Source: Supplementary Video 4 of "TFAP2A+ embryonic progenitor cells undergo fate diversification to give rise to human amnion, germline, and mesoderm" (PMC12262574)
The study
The authors differentiate human pluripotent stem cells in a 2D culture (GiMO). Single cells are seeded at low density on Geltrex, then overlaid with E8 medium containing 4% Geltrex. They ask how amnion-like, primordial germ cell-like and mesoderm-like cells are related.

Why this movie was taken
To follow cells live before fixing and staining the same positions. If it is Video 4, the later stain was SOX17, for germ cell-like cells; that stain is not visible in the two frames supplied. Cells are UCLA2 embryonic stem cells with TdTomato linked to TFAP2A. Grey is phase contrast; orange-red is TdTomato, reporting TFAP2A expression. Single panel, spinning disk, merged z-stack, one frame every 20 min. The clock runs from 21:00 to 67:20 (hours:minutes), apparently hours after overlay. No scale bar is visible.

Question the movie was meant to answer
Which cells express the reporter, when does it change, and what is the reporter history of cells identified by staining afterwards?

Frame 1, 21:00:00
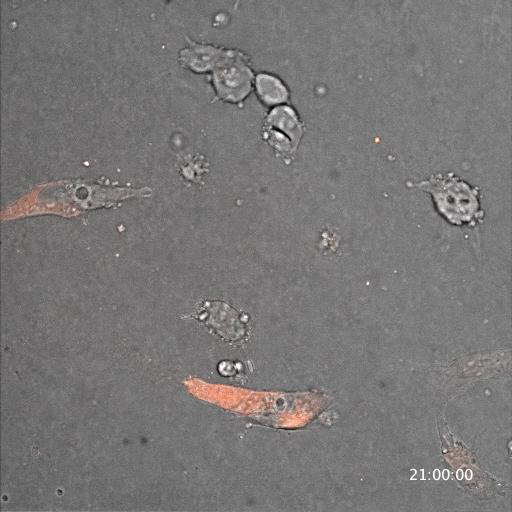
These are human pluripotent stem cells, seeded singly and overlaid with dilute basement-membrane matrix, which supplies adhesion ligands such as laminin. In other human stem-cell models, BMP signalling induces the transcription factor TFAP2A early, as cells leave pluripotency. TFAP2A marks amnion-like cells and also progenitors that can give rise to germ cell-like cells, so its expression alone does not settle fate. The experiment therefore follows each cell's TFAP2A history before its later identity is read by staining.

At 21 h the population is already heterogeneous. One long, spread cell, or possibly two closely apposed cells, reports TFAP2A strongly, an elongated group at the edge of the field is partly positive, and a few thin, flattened cells are faint. The compact, blebbing cells and the small chain of touching cells show little or no reporter. In this field, then, reporter expression tends to accompany spreading, though the faint flat cells show that shape does not predict its level. TdTomato fills the cell bodies rather than only nuclei, so it probably reports expression rather than TFAP2A's location, and because the protein is long-lived it will lag behind any shutdown. Small granular remnants suggest some cells have died. Neighbours could be sisters or chance contacts; one frame cannot tell.

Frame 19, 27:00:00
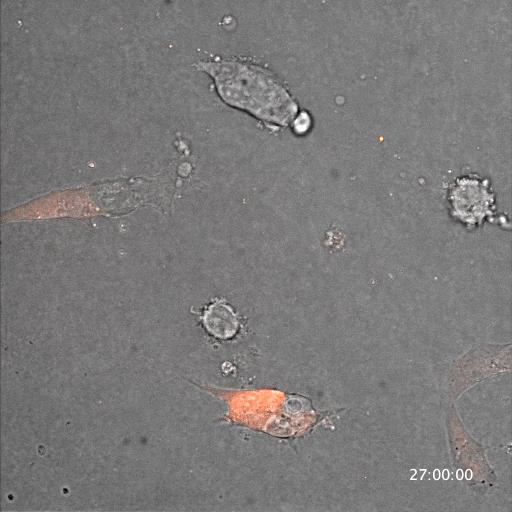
Over these six hours the cells change shape and contacts much more than TFAP2A status. The strongly reporting group retracts within about an hour; one positive body bulges away as a separate ball at 21:40 and merges back by 22:20. The group then stays rounded for roughly three hours and respreads with a thin tail. That is long for mitotic rounding, so actomyosin contraction is likelier, though a division cannot be excluded. TdTomato stays high throughout, so expression here does not depend on being spread, which weakens the earlier link.

After respreading, a sharp reporter border separates a bright cell from at least one much dimmer neighbour, so the group holds several cells rather than one. The elongated group at the left-hand edge shows a similar border, so touching cells can differ in TFAP2A history.

The reporter-negative chain compacts into one smooth-edged cluster, probably through E-cadherin adhesion. One cell at its end becomes a smooth sphere by 26:20, and at 27:00 a smaller refractile body sits at that end: probably mitosis, possibly shedding. The isolated bodies keep blebbing and stay negative, as dissociated human stem cells do when contractility is high. They are wider than a single rounded cell would be, so each may already hold more than one cell.

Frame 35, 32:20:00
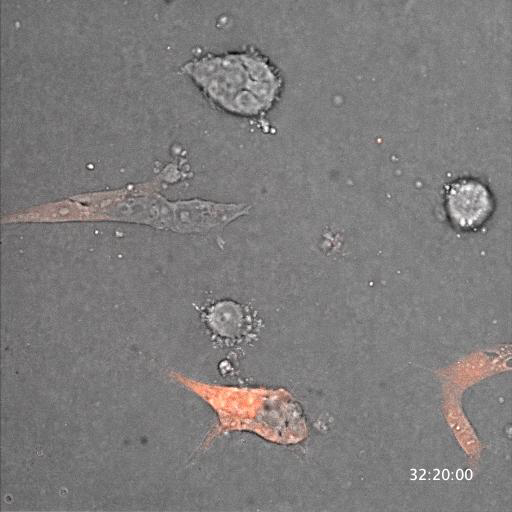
The bright group resolves into a mosaic of at least three cells, more than earlier notes could establish. Around 29:40 its cells bulge apart at clear borders. By 32:20 reporter-positive cells have stretched tails outward and flank a compact, nearly reporter-negative part, with a dim positive rim along its side. Differences in adhesion and cortical tension probably drive this sorting, though one positive cell may simply lie over its neighbours.

TdTomato rises in the initially faint flat cells at the right-hand edge. Their lower end retracts and rounds, then re-extends, so thickening could add signal, but the still-spread upper part brightens too and the group's total signal about doubles, suggesting continuing TFAP2A induction. The left-hand group does the opposite: it elongates and its positive cells pale by about a quarter while their total signal barely changes, so thinning explains most of it.

The compact cluster stays negative and broadens. Its round end cell is replaced at 27:20 by a half-sized refractile body meeting a wedge-shaped cell across a straight border, and both merge into the outline by 27:40. That favours division with daughters respreading; the vesicles beneath were there beforehand. One isolated blebbing body becomes smooth and round, but it is too wide for one mitotic cell, so it is more likely a small cluster pausing its blebbing.

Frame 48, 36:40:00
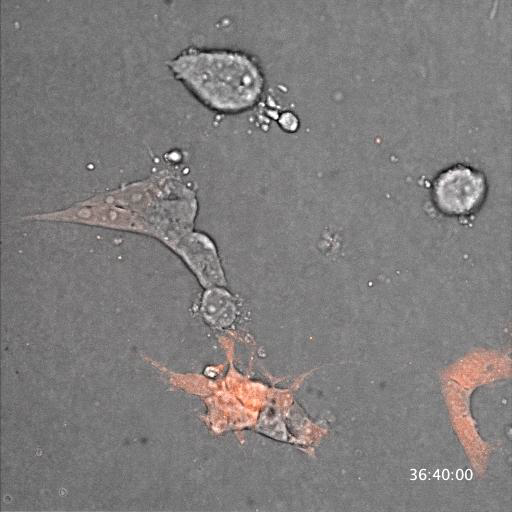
Cell contacts are being remade across the TFAP2A boundary. The left-hand group spreads its reporter-negative front, and by 34:20 a thin process reaches the isolated blebbing body. By 35:20 they touch; the bridge then thickens and contracts into a smooth-edged, segmented chain as the group's rear withdraws. Cadherin adhesion and actomyosin tension probably drive this. From below, a positive cell also sends up a thin process that reaches the same body at 34:00 and has broken by 34:40. The contacted body blebs less but stays negative, so neither contact visibly induces TFAP2A yet.

The bright cells bulge apart from 33:40, then respread by 36:40 with branching protrusions toward that body. More positive bodies are distinguishable, so a division is possible, but no mitotic figure is clear. Their near-negative neighbours persist, so close contact has not equalised reporter expression. TdTomato in the left-hand positive cells is now about half as intense as at 21 h, mostly through spreading, since their total signal has fallen much less. The right-hand edge cells keep brightening.

The compact cluster smooths again and extrudes small refractile bodies, probably dying material. The round body at right stays undivided and much wider than a single rounded cell, so it is probably a compact cluster rather than a mitotic cell.

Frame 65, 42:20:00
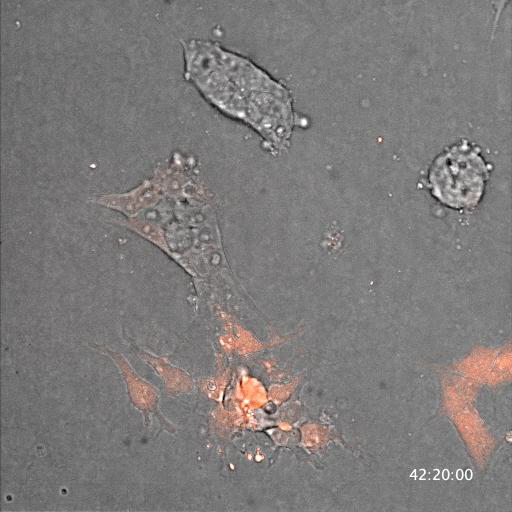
The TFAP2A-reporting group is now breaking up into individual migratory cells. From about 38:40 its left side sends out a broad process, which branches by 40:20. By 42:20 two spindle-shaped positive cells lie apart with their own tails, and another has moved up to the foot of the left-hand group. This scattering resembles an epithelial-to-mesenchymal transition, probably with weakened cadherin adhesion, but does not identify fate. The leavers look paler than the core, through thinning or dilution. One positive cell takes up a refractile body that lay beside it: by 41:00 the body is inside the cell and stays there, so these cells probably clear dying neighbours. Bright fragments appear by the core at 42:00.

At the right edge, a positive cell rounds into a two-lobed body at 39:40, is two bodies at 40:00 and has respread by 40:20, so reporter-positive cells still cycle.

The left-hand group retracts its positive tail and flattens into a sheet, absorbing the formerly blebbing body, which spreads but remains negative. Its rear cells look no brighter even when they round up near 39:00, so their reporter is now truly falling. The compact cluster elongates and stays negative. The round body at right enlarges and turns lumpy, clearly multicellular, and faint TdTomato appears on one side by 42:20.

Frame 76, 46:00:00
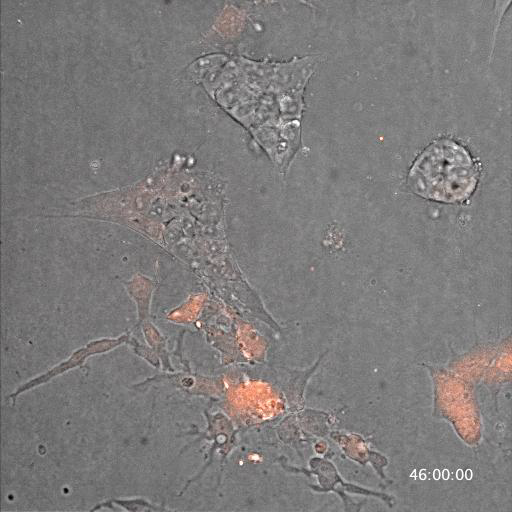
The TFAP2A-reporting cells are now dividing while they scatter. One spindle-shaped cell rounds into a smooth sphere at 43:40, and by 44:20 elongated cells lie on either side of its site; one migrates away. Its neighbour contracts at 44:40, is a sphere at 45:00 and two bodies at 45:20, which then respread. In the right-hand edge group, the lower cell becomes a bright sphere at 44:40; at 45:00 two smaller bright bodies meet across a sharp border, and they respread within the hour. This speed and order mean three mitoses, so cells that stay and cells that leave both cycle. The first cell shines when rounded but its likely daughters look pale soon after, too fast for stable TdTomato to decay, so thinning explains much of the paleness.

Branched, nearly reporter-negative cells also leave the group, probably an EMT-like loss of cohesion; low signal need not mean TFAP2A was switched off. The brightest core cell broadens and persists. The cell left of it keeps its internalised body, which darkens.

The compact upper cluster spreads from 44:40 into a flat, pointed sheet, still negative, as a weakly positive cell nears it, so spreading alone does not visibly induce TFAP2A. In the multicellular body at right, the patch of faint TdTomato widens, suggesting late, weak induction in some of its cells.

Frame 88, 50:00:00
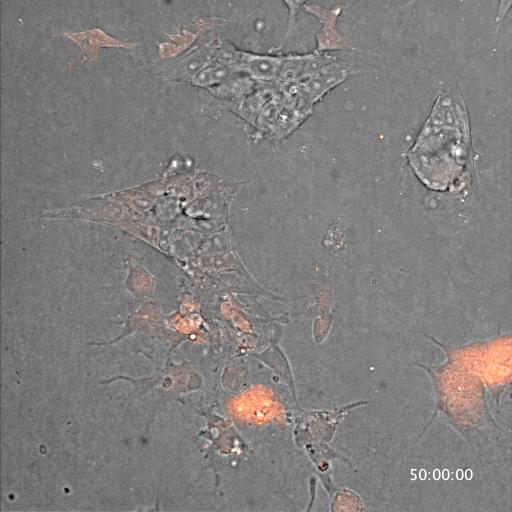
The TFAP2A-reporting population keeps dispersing, and division probably feeds that dispersal. A positive cell at the foot of the left-hand group becomes a smooth sphere at 46:40; by 47:20 several smaller bodies occupy its place, favouring mitosis. By 48:00 a small, bright cell has appeared alongside; it stretches, branches and lies well apart by 50:00, probably a daughter, though crowding prevents certain tracing. Its brighter neighbour is a sphere at 48:20 and two apposed bodies at 48:40, a clear cytokinesis. Low in the field a nearly negative cell also divides at 47:40 to 48:00, so reporter level does not set who cycles.

The brightest core cell stays compact while paler cells scatter. Several pale cells carry round inclusions for hours, probably engulfed debris. The right-hand edge group stays cohesive, broadens, extends thin processes and brightens strongly, its brightest part about doubling by 50:00. Rising TFAP2A expression is likely, though a brighter cell may also be moving in from outside the field.

Positive migrants enter from above and reach the formerly compact cluster, which flattens further yet stays negative, so contact has not visibly induced TFAP2A within these hours. The multicellular body at right polarises into a teardrop sheet from about 47:20, probably as integrin adhesion outweighs cortical contraction. Its faint TdTomato patch is strongest at about that time.

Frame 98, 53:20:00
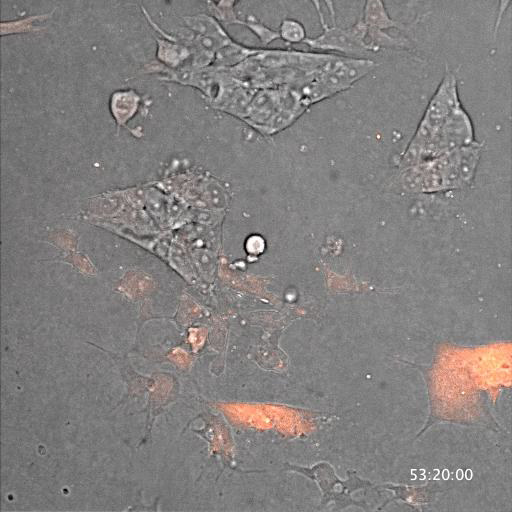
The brightest TFAP2A-reporting core finally polarises. It stays compact until about 51:00, then lengthens from about 51:20 into a long, straight-edged body, probably as adhesions at its ends pull against actomyosin tension. TdTomato stays strong, so the earlier contrast between a compact bright cell and pale scattered cells was partly temporary. Paler positive cells keep migrating and exchanging short-lived contacts; the one carrying the dark inclusion is a stretched, pale cell throughout. The right-hand edge group brightens further, so high and low reporters are moving apart.

The left-hand group withdraws its rear tail and front sheet into a tighter wedge, which suggests its cells keep their adhesion while migrants detach around it. A highly refractile sphere with small fragments appears beside it by 51:20 and stays undivided, more likely a dying or settled cell than mitosis.

A weakly positive migrant rounds against the upper cluster and joins its flank, yet the cluster stays negative. Another entering cell becomes lobed at 52:20, then a blebbing body; division is unconfirmed. The right-hand teardrop flattens further. The faint TdTomato at its base is real, since it appeared there only from about 42 h, but it is now weaker than at 47:20; spreading could explain that, or brief induction.

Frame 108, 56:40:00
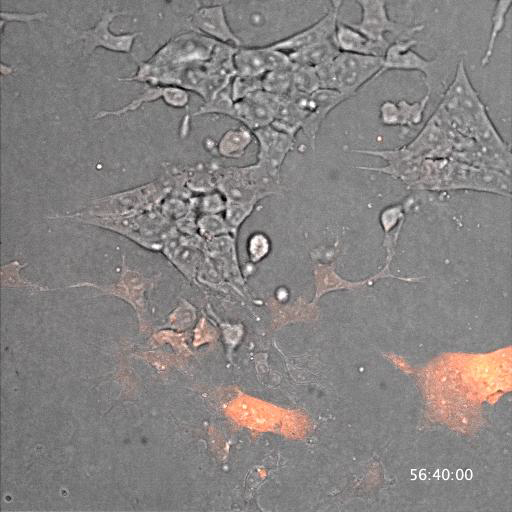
The cohesive groups are joining while pale migratory cells keep dividing. The upper, negative cluster extends a point downward from about 55:40 and by 56:40 bridges to the left-hand group, probably through cadherin contacts. Inside both, cells look thicker with clearer borders, and neither gains TdTomato; the left-hand group keeps only a trace in its rear cells.

The dividing cells fall into two kinds. The pale cell that has carried its inclusion since leaving the bright group rounds at 55:20 and is two bodies at 55:40. Rounded, it is about twice as bright as when flat, and not much dimmer than in the first hours after 41:00. Another inclusion-bearing cell beside the core divides at 54:40 to 55:00 with a similar level. In such traced cells, then, paleness is mostly thinning. By contrast, a sphere near the left-hand group that divides at 55:00 and another below it that divides at 55:40 hold only about a third as much or less. Their origin cannot be traced, so they may have lost TFAP2A or never expressed much.

The core is probably two or more cells: a bright sphere forms at one end at 54:00, splits into lobes by 54:20 and respreads by 55:00, probably a division. The edge group keeps brightening, so reporter levels are diverging. The right-hand sheet spreads further and extends spikes.

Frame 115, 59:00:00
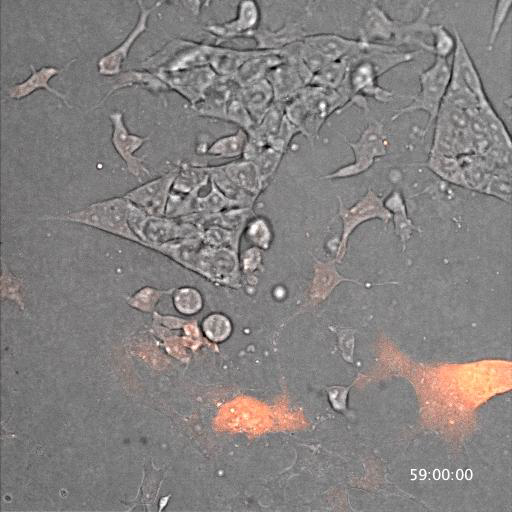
Migratory cells with little TdTomato are probably entering mitosis almost together below the left-hand group. One becomes a smooth sphere at 58:40 and is a small spread cell by 59:00, though a second daughter is not clear. Two neighbours then round into spheres by 59:00, and band-like texture inside them is consistent with aligned chromosomes. They look nearly negative even at this thickness, several times dimmer than the traced leaver when it rounded at 55:20, so their TdTomato is genuinely low. Whether they lost it or came from cells that never expressed it cannot be told, because their lineage is not traceable through the crowd.

The bridge between the two cohesive groups broadens and its cell borders sharpen, so they are consolidating into one epithelial-like sheet. The right-hand sheet withdraws its spikes by about 58:20 and gains a smooth edge, probably through contractile tension along its margin. Its basal TdTomato has faded to less than half its level at 47:20, which fits brief, weak induction, diluted or thinned since.

The bright core shortens from its stretched form while keeping flat fringes, and the edge group widens its leading process. Both stay strongly positive and the edge group's total signal is still climbing, so the divergence in reporter level widens.

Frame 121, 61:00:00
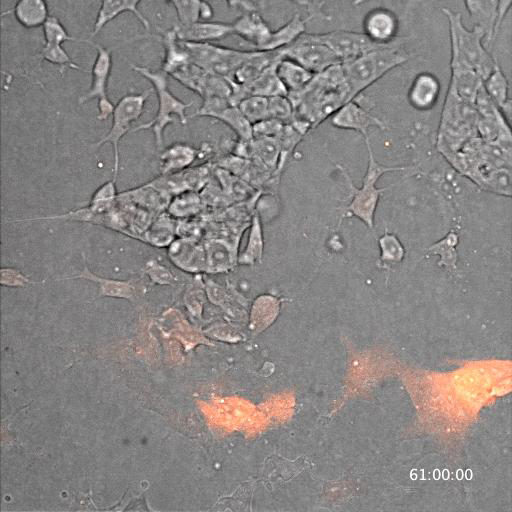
The paler migratory cells are completing divisions. Both spheres below the left-hand group are gone by 59:20, the upper one replaced by two smaller apposed bodies, and small spread cells occupy the site by 59:40. This strengthens the mitosis reading, though crowding still hides the lower sphere's daughters. Above the upper sheet, a sphere at 60:20 is two touching bodies at 60:40, another division. Smooth spheres beside the upper and right-hand sheets at 61:00 have little TdTomato and may be the next to divide.

A weakly positive migrant crawls to the left-hand group's lower tip, touches it from about 60:00 to 60:40, then shortens into a smooth teardrop, either letting go or rounding up for mitosis. Over the last 20 min, the group's pointed tip rounds into bulging cells. Loss of tip anchorage, letting cortical tension dominate, probably explains that speed; whether the migrant's withdrawal triggered it is unclear. The group remains nearly negative, with a trace of TdTomato toward its rear.

The bright core becomes two lobes with a sharp difference in reporter level, supporting at least two cells. The edge group's leading process extends downward and forks, while both retain strong TdTomato.

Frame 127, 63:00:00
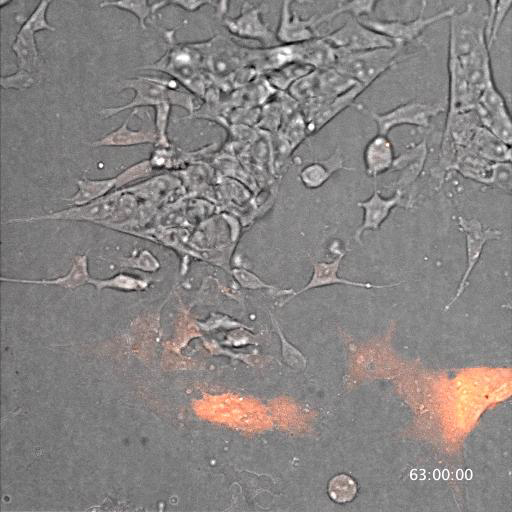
The paler migrants keep cycling, and one division can now be followed. The weakly positive teardrop below the left-hand group becomes two touching spheres at 61:20, and small spread cells replace them by about 61:40, so its shortening was mitotic rounding. The spheres beside the upper and right-hand sheets have also gone by 61:40, with spread cells nearby, consistent with mitosis. A flat, faintly positive cell near the bottom becomes a sphere in the final 20 min, perhaps entering division.

The joined, nearly negative sheet regains tension. Its bulging lower tip flattens from about 62:00 into a taut, straight margin, probably as cells re-anchor and pull on a shared actomyosin edge; no new TdTomato appears.

In the strongly positive edge group, a smooth lobe appears at 61:40 beside the brightest cell, looks two-lobed at 62:00 and is gone by 62:20, possibly a division or brief rounding. The core's dimmer lobe spreads outward, and the difference in reporter level persists.

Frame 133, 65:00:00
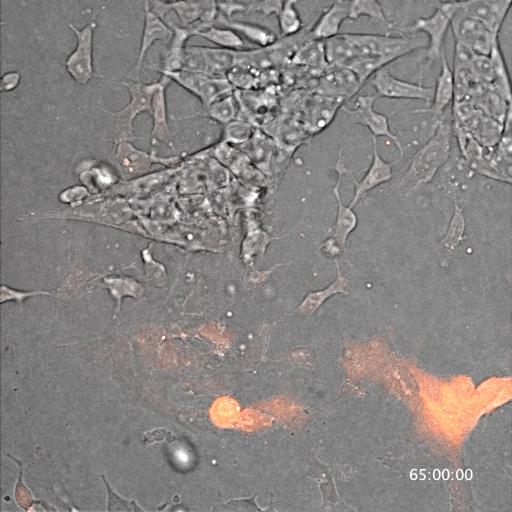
Cells divide at both ends of the TFAP2A reporter range. The brightest cell of the edge group gathers into a compact body at 63:40, is two bright spheres at 64:00 and respreads from 64:20, so the strongest reporters still divide. The faintly positive sphere near the bottom becomes two touching spheres at 63:20 and flat cells by 63:40, confirming the mitosis suspected earlier. A sphere beside the right-hand sheet also gives an apposed pair at 63:20. A low-reporter cell lying against the edge group's leading process rounds at 64:20 with a band-like interior, probably aligned chromosomes, and is gone by 64:40. In the strongly positive core, a smooth sphere forms only at 65:00, probably entering mitosis too.

The joined sheet's lower margin changes from taut to bulging by 64:00, then becomes a narrow cord of cells at its corner by 65:00. This may be cells leaving, or migrants attaching.

A weakly positive cell beside the left-hand group flattens by 65:00 with bright puncta next to refractile bodies. It may have engulfed dying neighbours' debris, as other positive cells appeared to do earlier, though lysosomal TdTomato or autofluorescence is equally possible.

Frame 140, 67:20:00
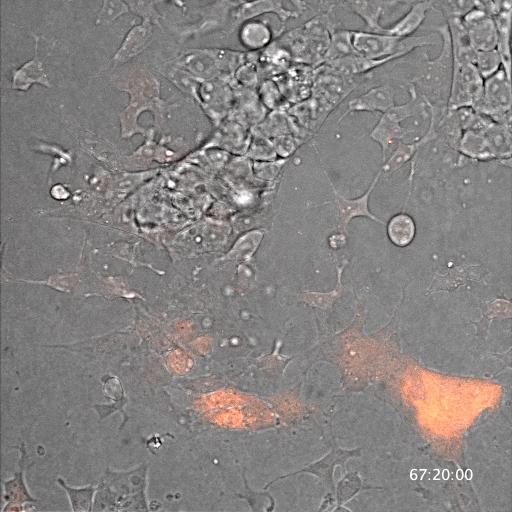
The TFAP2A-reporting cells are dividing right up to the end of the recording. The bright core sphere becomes two touching spheres at 65:20 and spread cells by 65:40, confirming that strong TdTomato is compatible with mitosis. Its surroundings then pale over the last two hours, through spreading or dilution. A moderately positive cell above rounds at 66:40, and two smaller bodies sit there by 67:20 beside another rounded cell. A low-reporter migrant and a cell at the upper sheet are also spherical at 67:20, probably entering mitosis.

In the lower sheet, compact cells draw away from flat marginal cells, with sharp borders from 66:40. The marginal cells carry faint TdTomato and lie where the left-hand group's reporting cells began, so they are probably dimmed descendants of those early reporters, though joined migrants cannot be excluded. Differential adhesion probably drives the separation. The corner cord breaks up into separate cells, favouring departure. Bright puncta travel with their cell, consistent with internalised debris.

The edge group contracts but stays bright. Reporter histories therefore remain divergent; the frames alone do not assign germ cell-like, amnion-like or mesoderm-like fates.

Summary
Single human pluripotent stem cells adhere to dilute basement-membrane matrix and diverge in TFAP2A expression, cohesion and motility. At 21 h, a central group reports TFAP2A strongly and part of a left-hand group moderately, beside weak and negative cells. From about 26 h, TdTomato rises in initially faint cells at the right edge and keeps rising to about 65 h, while the left-hand group fades and the upper cluster stays negative. From about 38:40, paler positive cells leave the bright group and migrate singly, a scattering that resembles an epithelial-to-mesenchymal transition. Other migrants enter from outside the field, so their history is unknown.

Cells round and respread as pairs from about 39:40 to the end, across the whole reporter range, including the brightest core and edge cells. The cohesive upper and left-hand groups spread and join near 56:40, probably through cadherin adhesion. By 67:20, three behaviours coexist: small, strongly reporting groups that stay cohesive; many pale, motile cells; and largely negative epithelial-like sheets with faint marginal cells. Debris, some of it taken up by positive cells, suggests that not all founders survive.

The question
The movie answers this partly. It shows four reporter histories: high from 21:00 (central group), rising about tenfold in total signal over the movie (edge group, part of this perhaps from cells moving in), falling (left-hand group, about half its intensity by 36:40 and about a third lower in total by 40:00), and weak and brief (one side of the right-hand cluster, appearing near 42 h, strongest near 47 h, nearly gone by 61 h). The upper cluster remains essentially negative to 61:00. Onset in the first bright cells precedes the recording. One migrant can be followed from the bright group, by its inclusion, to division at 55:40: it looks pale when flat but recovers most of its brightness when round, so its paleness is mainly thinning. Other dividing cells are truly low but untraced. Stable TdTomato would also hide shutdown. The final link is missing: without SOX17 or other staining, no reporter history can be assigned to a germ cell-like, amnion-like or mesoderm-like cell.

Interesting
1. Some cells keep raising their reporter while others fade or stay low. In human embryoid bodies, TFAP2A rises early in both germ cell-like and amnion-like cells, is sustained in amnion-like cells and lost from germ cell-like cells by 96 h (PMC10203729). The edge group may therefore be amnion-like, and fading cells germ cell-like or mesoderm-like. The divergence is fairly certain; the fates are guesses. Nuclear tracking with a destabilised reporter, then staining TFAP2A, SOX17, TBXT and ISL1, would test this.

2. The upper cluster stays negative despite hours of contact with positive cells. Epithelial polarity may limit access of BMP to receptors, which are basolateral in the mouse epiblast (PMC6778081), or the migrants may not supply an inducing signal. Persistence is clear; the cause is unknown. Phospho-SMAD1/5 and ZO-1 staining, plus added BMP4 or Noggin, could distinguish these.

3. Touching cells differ sharply in reporter by 21–32 h. If clonal, sisters diverged early; if not, different founders met. The borders are convincing, the lineage is not. Mixing differently labelled founders and imaging from seeding would decide.

